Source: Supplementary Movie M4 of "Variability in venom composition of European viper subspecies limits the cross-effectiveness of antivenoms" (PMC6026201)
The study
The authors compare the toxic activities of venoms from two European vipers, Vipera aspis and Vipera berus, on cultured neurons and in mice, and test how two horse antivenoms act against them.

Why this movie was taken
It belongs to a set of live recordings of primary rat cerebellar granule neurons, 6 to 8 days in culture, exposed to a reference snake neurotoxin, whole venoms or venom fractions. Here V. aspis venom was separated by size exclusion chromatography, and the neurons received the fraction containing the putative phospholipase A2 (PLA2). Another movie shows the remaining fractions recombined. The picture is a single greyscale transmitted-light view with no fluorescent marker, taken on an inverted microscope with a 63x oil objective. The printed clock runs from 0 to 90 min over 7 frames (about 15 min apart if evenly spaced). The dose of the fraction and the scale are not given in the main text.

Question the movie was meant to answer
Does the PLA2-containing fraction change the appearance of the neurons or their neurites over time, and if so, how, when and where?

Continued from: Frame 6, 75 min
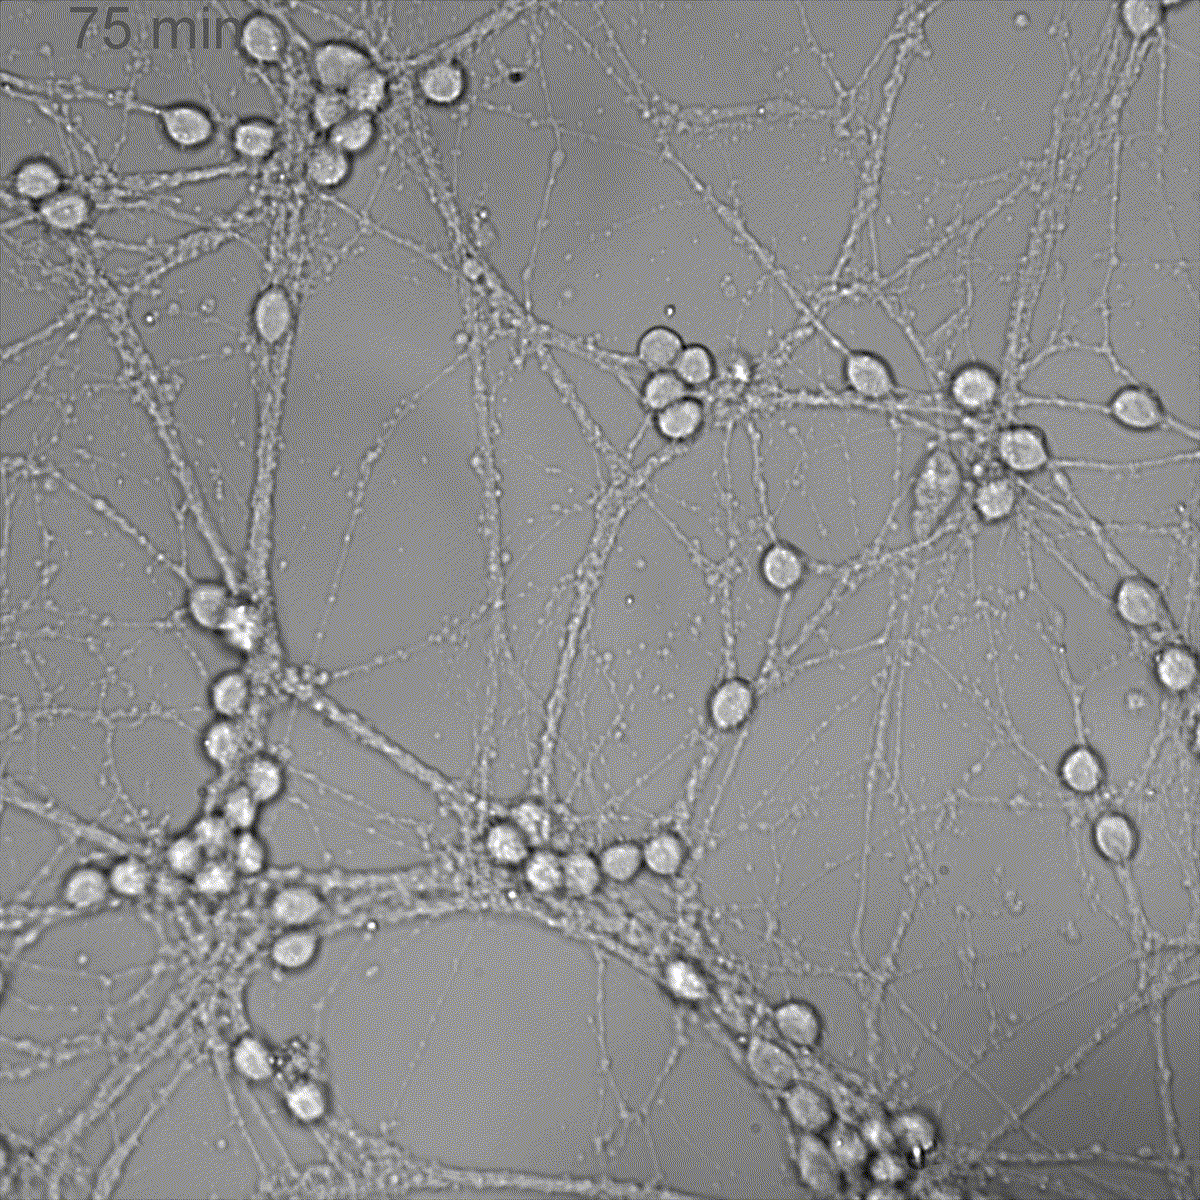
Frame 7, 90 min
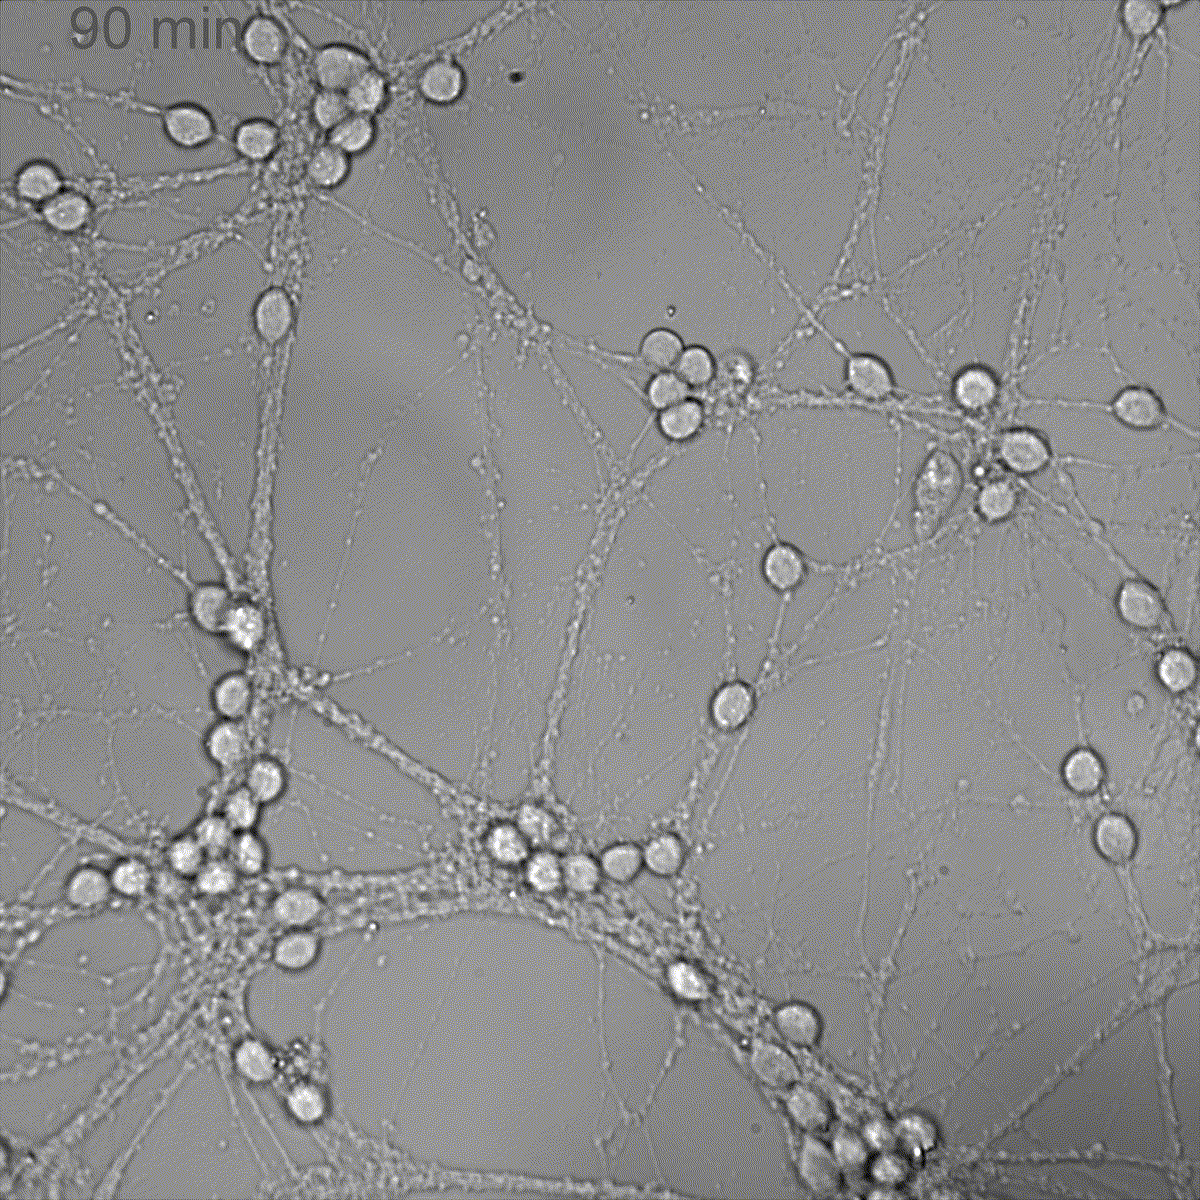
The neuritic injury persists without visible recovery, and the response is now mostly holding rather than spreading. Single neurites still carry beads, the thick bundles remain lumpy but continuous, and the clump at the left end of the long fascicle is still there. Many fine branches look fainter, but background specks changed contrast too, so a focus shift probably explains much of this and neurite loss cannot be claimed.

The same shift matters for one bright, compact body beside the central cluster, which now shows a wider, paler outline. It had much the same broad outline at 0 min, so it probably has not swollen. The pale soma in the lower central cluster stays pale and ragged without fragmenting, so its change is lasting, though its fate is unknown.

Most neurons are now compact, closed and nearly round, with a length-to-width ratio down from about 1.4 at the start to 1.3. Neurons given the other venom fractions also lost about 30% of their outline area over 90 min, but they kept their tapered shapes and even neurites. Beading and rounding therefore go with this fraction, whereas the narrowing does not. That pattern is consistent with PLA2 disturbing membrane and calcium balance, but without an enzyme-inhibited control the enzyme's role is unproven.

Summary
Cerebellar granule neurons link clustered somata through fine neurites and thick fascicles. At 0 min the fascicles are taut and most fine branches are even. By 15 min the finest branches carry rows of beads, and by 30 min the bundles are lumpy too. Beads keep appearing in fine branches until about 45 min, then persist without visible recovery. The most compact fascicle shows bulges at 60 min, and these gather into a clump at its left end by 75 min. By 90 min many fine branches are faint, but focus changed as well, so their loss is unproven.

Somata stay anchored with closed outlines but lose about a third of their outline area, and spindle-shaped ones round up, mainly from 45 min on. A PLA2 probably generates lysophospholipids and fatty acids, which are thought to promote vesicle fusion and hinder retrieval (PMC3402474), and calcium may enter as well. Thin processes, rich in membrane for their volume, would swell first. The movie shows the swelling, not these steps.

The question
Yes, the neurons change. Neurites develop discrete, lasting swellings, first in fine branches by 15 min, then in bundles by 30 min, and in the most compact fascicle by 60 to 75 min. Bead-like spots roughly double by 60 min. Somata narrow and round up but mostly stay intact. Comparing 0 with 30 min shows the beading best; 45 and 75 min show its persistence and late fascicle involvement. The 90 min frame is weaker evidence because focus changed.

The companion recordings help with cause. Neurons given the other V. aspis fractions keep even neurites and tapered somata for 90 min, while whole V. aspis venom produces beading and stronger rounding within 60 min. This ties both changes to the PLA2-containing fraction, but not to the enzyme itself, since no enzyme-inhibited control is shown. Each condition is one field, and none reports transmitter release, calcium or death.

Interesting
1. Soma narrowing and soma rounding come apart. Cell bodies lose about 30% of their outline area with this fraction, with the other fractions and with V. berus venom, so the narrowing probably reflects recording conditions such as evaporation raising osmolarity. Rounding appears only in the two recordings, of this fraction and of whole V. aspis venom, that I measured and that also bead, and could mean loss of pull from injured neurites or of cytoskeletal tension. I am fairly sure of the difference, less sure of the causes. Measure soma volume in focal stacks at controlled osmolarity, with actin and tubulin labels and untreated controls.

2. The large vacuolated cell beside the right-hand cluster keeps its elongated shape and about nine tenths of its area to 75 min, while neurons fall to about two thirds. It may be a non-neuronal or already damaged cell with different sensitivity or poorer volume control. This is tentative, from one cell. Identify such cells with neuronal and glial markers after recording.

3. One cell in the lower central cluster, already bright and irregular at 0 min, pales abruptly by 75 min and stays pale, while the cell touching it does not. Venom may speed the failure of compromised cells, but confidence is low. Add a membrane-impermeant dye and compare with controls.

